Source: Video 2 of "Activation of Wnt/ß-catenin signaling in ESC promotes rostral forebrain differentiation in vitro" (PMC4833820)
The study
The authors use mouse embryonic stem cells (ESCs) to ask how Wnt/ß-catenin signaling in the stem cell state relates to later differentiation into rostral forebrain cells in three-dimensional culture.

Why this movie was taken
To follow ß-catenin, the mediator of Wnt signaling, in living ESCs before differentiation. The cells are E14Tg2a mouse ESCs carrying ß-catenin fused to monomeric EGFP, driven by the CAG promoter from the Rosa26 locus (a pool of drug-selected knock-in cells). No Wnt-activating treatment is mentioned for this movie. An opening title card names the panels: left, ß-catenin-mEGFP (green, reports the level and location of the fusion protein); right, differential interference contrast (DIC) of the same colony. Live imaging with an incubator-combined confocal system, 488 nm excitation, one frame per 15 min, played at 15 fps. The related figure montage covers 6 h; the total length of the movie is not stated. No clock or scale bar is seen in the frames supplied.

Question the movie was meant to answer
What does the ß-catenin-mEGFP signal look like in the individual cells of a living ESC colony, and what, if anything, happens to it over time?

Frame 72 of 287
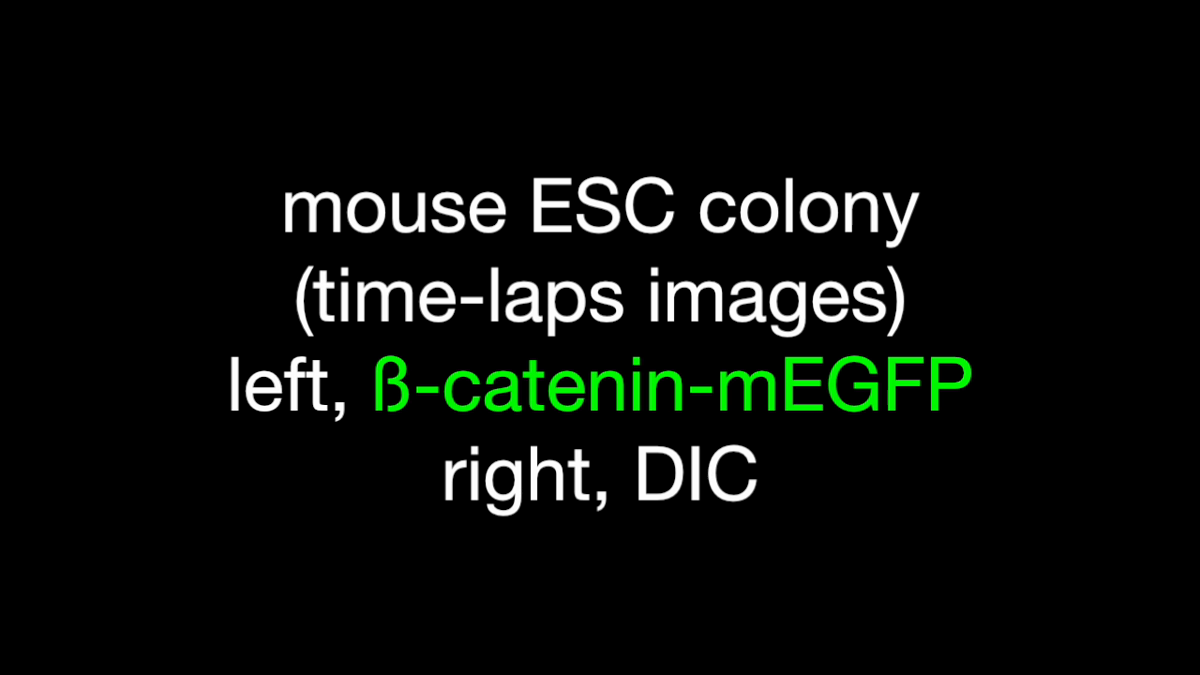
Mouse embryonic stem cells grow as compact colonies held together by E-cadherin, and ß-catenin serves them in two ways. At cell contacts it links E-cadherin to α-catenin and the actin cortex. In the cytoplasm, the destruction complex (Axin, APC, CK1 and GSK3) phosphorylates free ß-catenin and marks it for the proteasome. Wnt signaling inhibits that complex, so ß-catenin accumulates and enters the nucleus, where, in ESCs, it is known to relieve repression by Tcf7l1 and so support self-renewal.

Here the CAG promoter at Rosa26 should drive the ß-catenin-mEGFP fusion fairly steadily. A change in one cell's signal would therefore probably reflect altered protein stability or location more than altered transcription, although CAG output can also vary. The cells are a drug-selected pool, so a fixed difference between neighbours could be clonal; a rise or fall within one cell would be better evidence of dynamic regulation. With no Wnt activator mentioned, any such change would probably arise from the colony's own signaling, or from division, changing contacts or movement through the focal plane.

The colony's present state cannot be read yet: this frame is only the title card, naming ß-catenin-mEGFP and DIC, with no cells shown. Whether ß-catenin is junctional, cytoplasmic or nuclear, and uniform or patchy, remains open.

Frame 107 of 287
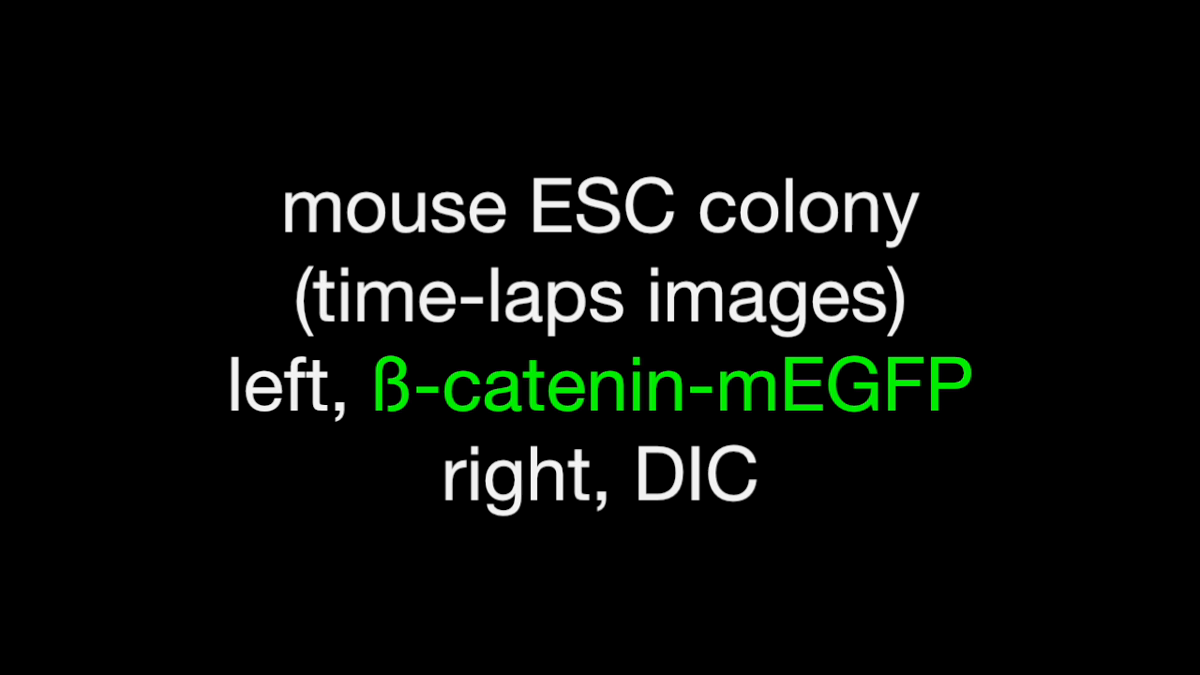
The stem cells are still not in view, so nothing can yet be said about what their ß-catenin is doing: the title card persists, and its slight dimming is probably the start of a fade into the recording, not a change in ß-catenin-mEGFP. These frames also cannot be counted as elapsed colony time at 15 min each, because the card is not part of the time-lapse.

When the colony appears, its first frame will serve as the baseline for each cell. Junctional ß-catenin bound to E-cadherin is generally long-lived, whereas the free pool is known from other cells to turn over within tens of minutes to a few hours when the destruction complex is active. Sampling every 15 min should therefore be able to catch slower rises and falls of the free pool in single cells, but would miss rapid shuttling between cytoplasm and nucleus.

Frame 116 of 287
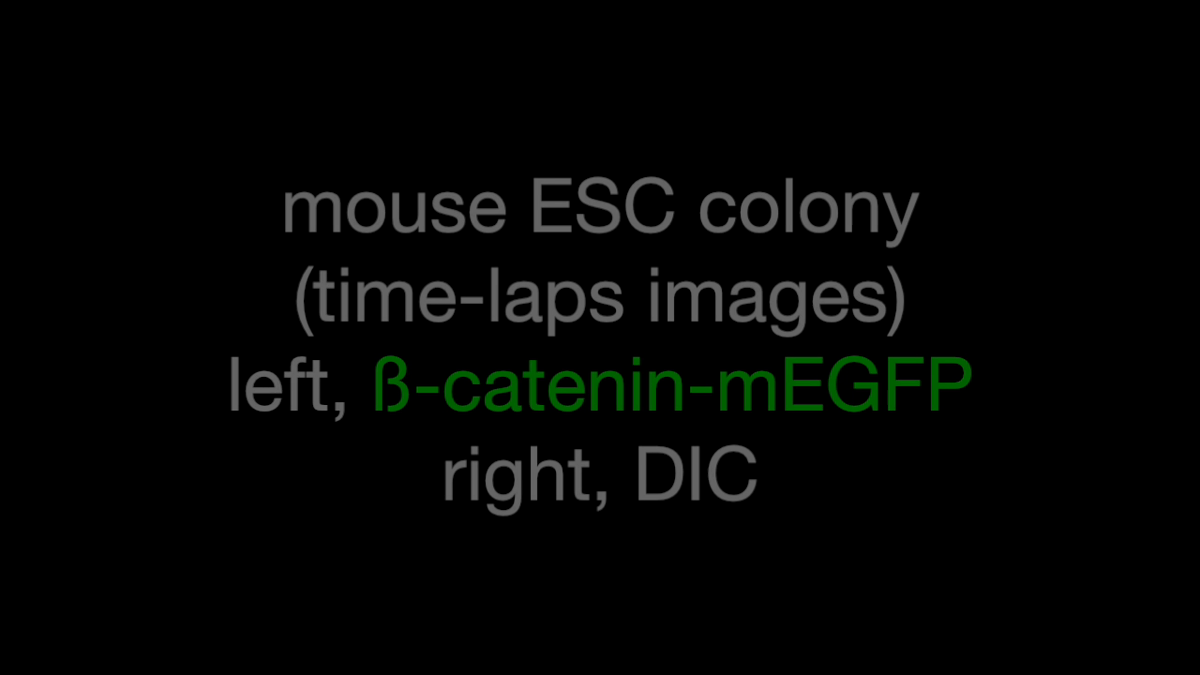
The stem cells have still not appeared, so this interval adds nothing about their ß-catenin. The title card fades steadily, all its words together, which confirms the earlier guess that the dimming is an editing transition and not a loss of ß-catenin-mEGFP. If the colony fades in the same way, any rise shared by the fluorescence and DIC panels in its first frames should be discounted too, and the baseline for each cell taken only once the picture is at full strength.

From then on, DIC will be the useful control. A cell whose ß-catenin-mEGFP changes while its outline and contacts stay put would point to altered stability or location of the protein, whereas a change that coincides with rounding for mitosis, or with a cell sliding over its neighbours, could come simply from geometry or focus.

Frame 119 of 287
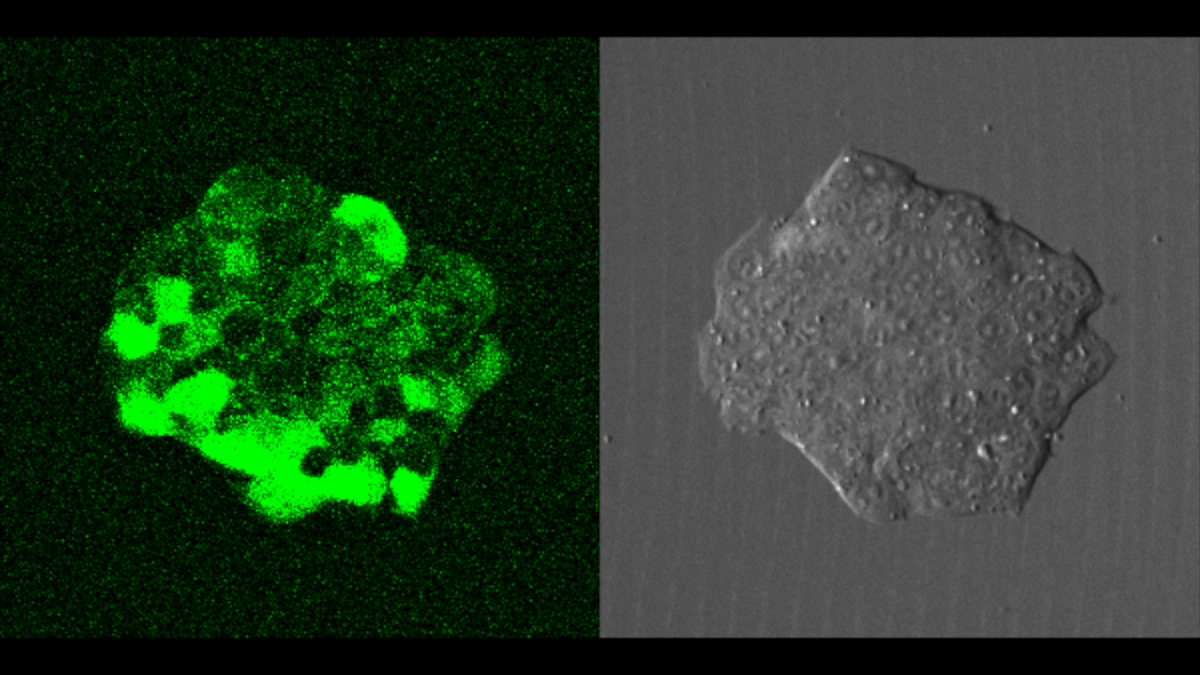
The stem cells appear at last, and they differ sharply in how much ß-catenin they hold. A minority, singly or in clusters mostly along the colony's margin, are filled with ß-catenin-mEGFP, while most of the interior has only faint signal. DIC shows one continuous, flattened colony there, so the dim regions are occupied by cells and not gaps.

In bright cells the fusion protein fills the cell body instead of merely outlining contacts, suggesting a large pool beyond the junctions. Their signal is saturated, however, so nuclear and cytoplasmic ß-catenin cannot be separated. Some dim cells have darker round centres, probably nuclei with little fusion protein.

Bright cells may be degrading ß-catenin less, perhaps through locally higher Wnt signaling. But clustering also fits sister cells inheriting high expression in this mixed pool, and thickness or focus may contribute. One time point cannot separate these; this is the baseline for asking whether individual cells switch level.

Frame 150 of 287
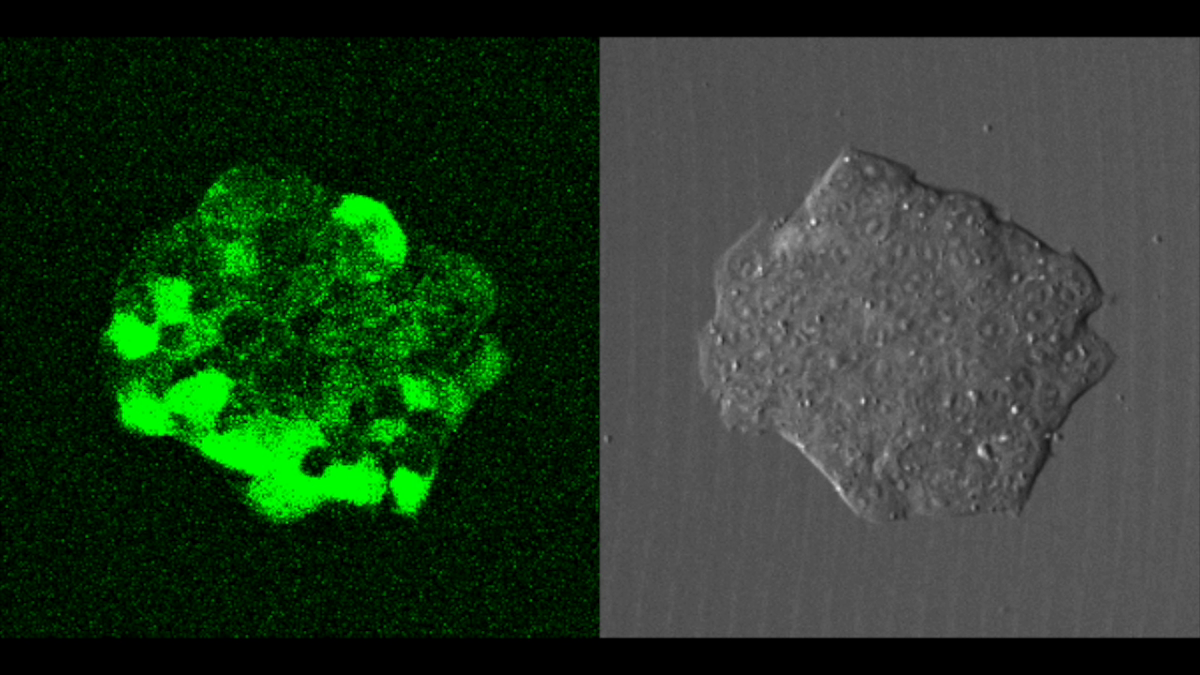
The colony shows no biological change here, and its stillness should not be read as stable ß-catenin. Each bright and dim cell keeps its signal, outline and contacts, but even the random speckle of the fluorescence repeats, so this is almost certainly one time point held on screen. Over the hours that so many separate 15-min time points would span, mouse ESCs, which typically divide about every half day, should have shifted and some should have rounded for mitosis.

The baseline does sharpen one point. Cells with very different ß-catenin-mEGFP levels lie directly against each other near the margin, and a small, round, dark area sits within the brightest cluster, perhaps a dim cell, a nucleus or a vacuole. Such abrupt steps between neighbours fit cell-by-cell differences in expression or degradation better than a smooth Wnt gradient across the colony. Whether those differences are fixed or switch remains untested.

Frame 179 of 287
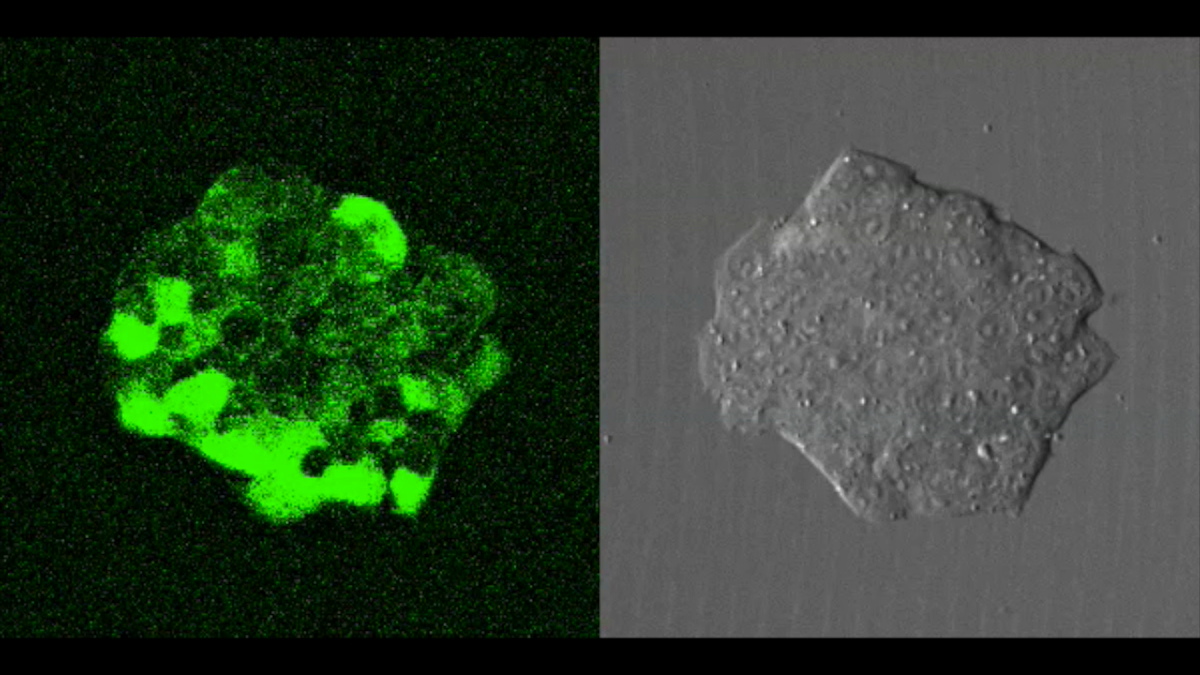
The stem cells show no biological change over this interval: every bright and dim cell, every notch in the colony margin and even the small granules seen by DIC stay exactly where they were, so this is almost certainly still the same held time point. The dim cells' ß-catenin-mEGFP looks slightly different in strength and texture, but the DIC background shifts in tone at the same time, which points to re-encoding of the picture and not to degradation or bleaching of the fusion protein.

The colony therefore still gives only a snapshot of uneven ß-catenin. Stable clonal differences and slow fluctuations in protein turnover would both look like this at one moment. Only when granules and cell borders begin to move, showing that real time is passing, can a rise or fall within one cell be used to tell them apart.

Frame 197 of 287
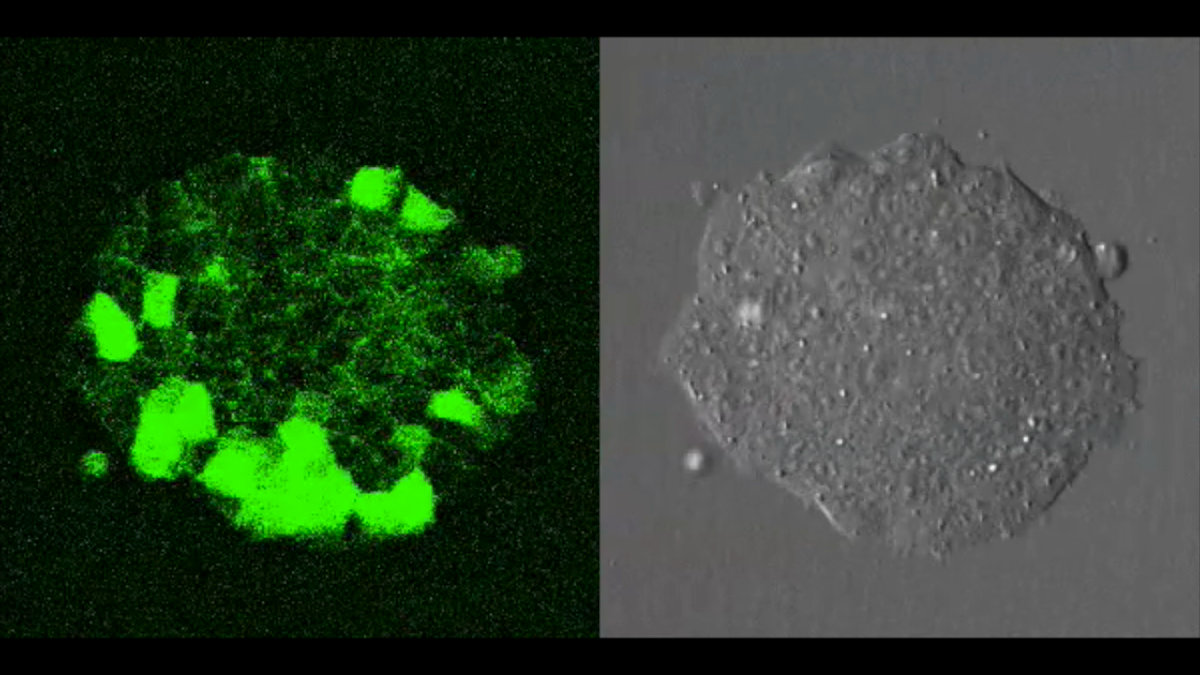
The colony is now visibly alive, spreading and rounding out its margin while the strongest ß-catenin-mEGFP cells stay saturated and the dim interior slowly fades. Each time point fills two frames here, so at 15 min per time point the interval covers about 2.25 h. The notches fill in and the footprint grows by about a third, whereas cells dividing about twice a day would add only about a seventh, so flattening and outward crawling probably supply most of it. Bright cells shift and change shape, and the curved bright patch at the upper margin resolves into two cells, by division or by neighbours separating. The dark spot in the lower cluster closes within the first time points, as another opens and shifts in the adjacent cluster, so these are more likely dim cells or gaps between moving cells than fixed vacuoles.

The bright cells' persistence fits stable, perhaps clonal differences, but saturation could hide a loss as large as that in the interior, where signal above background falls by roughly a third. There, diffuse signal gives way to a finer network, possibly junctional ß-catenin becoming clearer as the free pool falls; thinner cells, bleaching or a shifted focal plane would do the same. The faintly fluorescent round body beside the margin is probably a shed or dying cell.

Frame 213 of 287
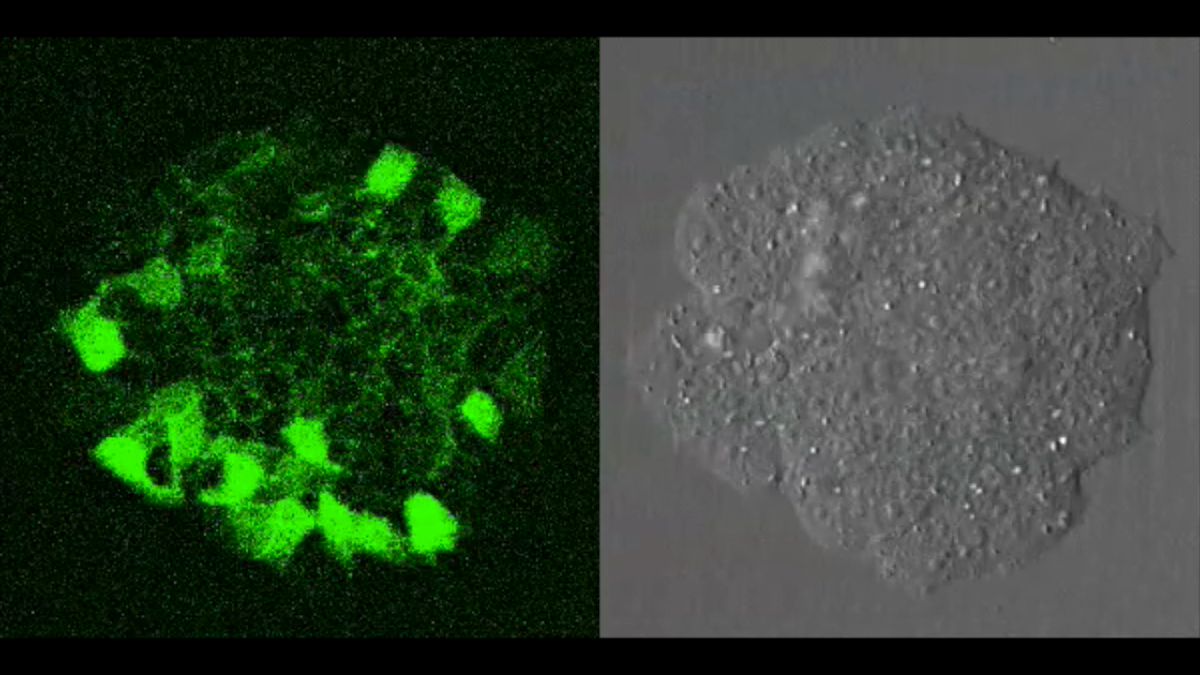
Some strongly expressing stem cells are now losing ß-catenin-mEGFP while others keep it, so the levels are less fixed than my last note suggested. The inner cell of the left-hand pair falls from saturated to moderate over about 2 h, losing at least 40% of its signal, while its outer neighbour stays near saturation. The lower cluster breaks from one saturated mass into separate cells of differing brightness. The dim interior fades too, by about a quarter, so bleaching or colony-wide thinning may contribute, but the inner cell's larger loss needs something extra. Faster degradation of its free pool is possible. So is local thinning, because the fading cell changes shape and the colony keeps spreading into lobes; saturation could still mask losses in the brightest cells. The spreading margin also overruns the round body beside it and takes in a dim, spread cell that lay just outside the opposite edge.

Rounded dark spaces open among the lower bright cells where DIC still shows continuous colony, so these are probably dim cells wedged between them. In the interior, thin outlines now ring dark centres, strengthening the case for junctional ß-catenin with little in the nuclei.

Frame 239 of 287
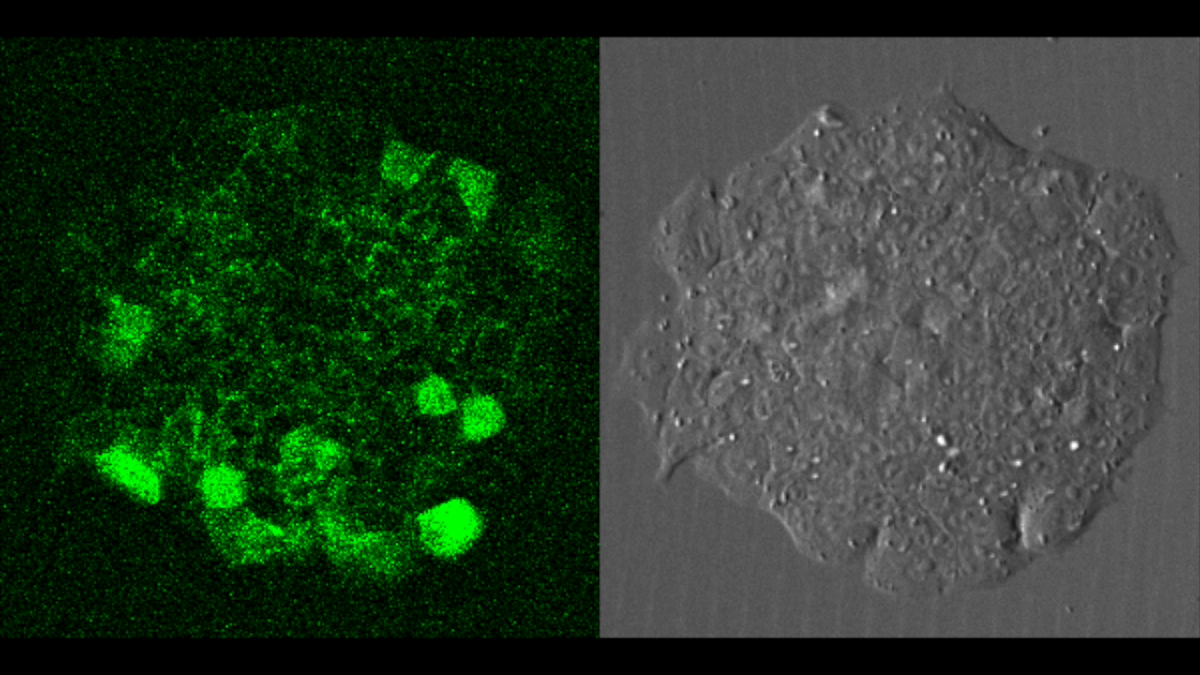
Individual stem cells now change ß-catenin-mEGFP at different rates, and at least one in the opposite direction. Over about 1.75 h of colony time, the upper-left cell of the upper pair and the two spread cells at the lower margin lose roughly a third to two fifths of their signal, and the upper-right cell about a quarter, while the right-hand bright cell loses only about a twentieth. Meanwhile a dim cell beside that right-hand cell more than doubles its signal, within about 1.5 h. The interior falls by a further tenth to a sixth, so bleaching may contribute but cannot explain a rise or such uneven losses. Cell-specific shifts in destruction-complex activity could, though the riser, which also becomes more compact, may have rounded or moved into focus, and the faders may have thinned.

Shape clearly matters: the persistently brightest lower cell forms a raised bulge by DIC, so thickness probably adds to its signal. The outer left-hand cell rounds up and within 15 min becomes two adjoining rounded bodies in both fluorescence and DIC, probably mitotic daughters. They then merge into a broader, dimmer patch, and most of the fall comes after the split, as spreading after division could produce. My earlier preference for stable clonal differences is therefore weakened. From about frame 228 the picture is held, so the last stillness is not biological.

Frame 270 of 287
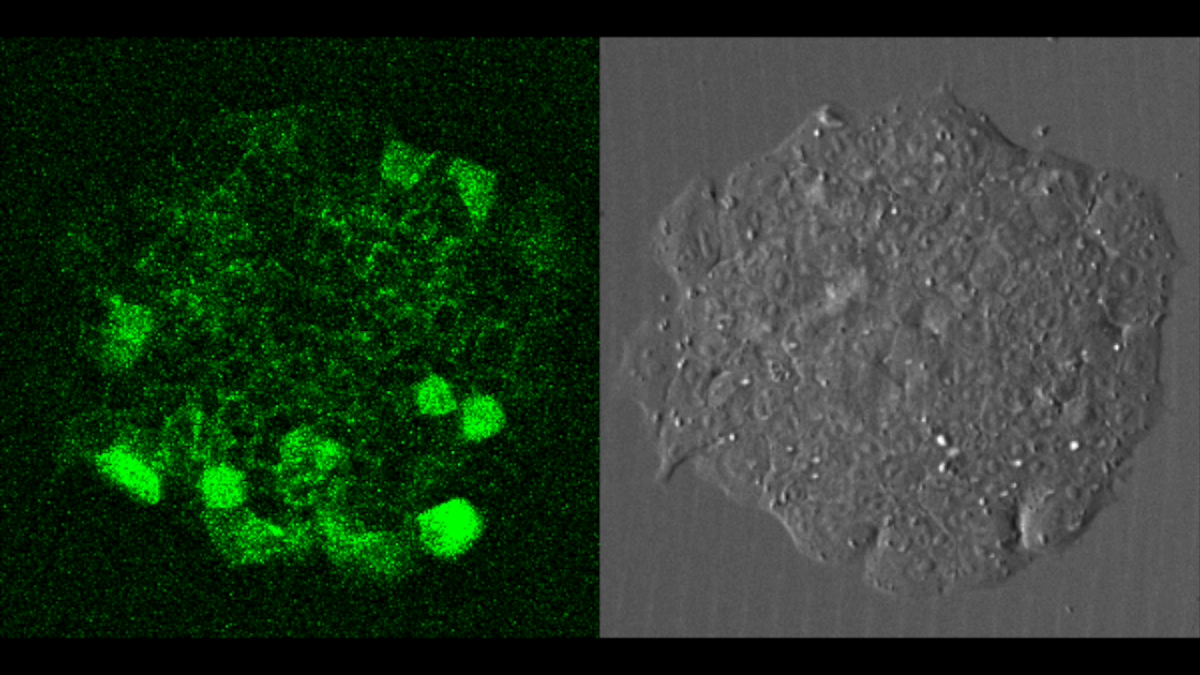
The stem cells make no visible biological change here: the last time point is still held, down to the fluorescence speckle and DIC granules, so this stillness is not evidence that ß-catenin has settled.

The final state does show how varied the cells remain. The compact cells at the lower margin hold the most ß-catenin-mEGFP, while broader neighbours are moderate and the interior keeps its faint network, which fits both thickness and true protein level contributing. In the moderately bright cells, no longer saturated, signal fills much of the body without a clear dark nucleus, so some fusion protein may be nuclear, although cytoplasm above or below could hide a nucleus. The short bright streak between two lower cells is probably a junction.

Over the moving part, about 6 h, many cells faded by very different amounts and at least one dim cell brightened. That supports dynamic, cell-specific ß-catenin signal, possibly through differing degradation, but without a Wnt reporter or a volume marker, Wnt activity itself remains inferred, and part of the fading may be bleaching or thinning.

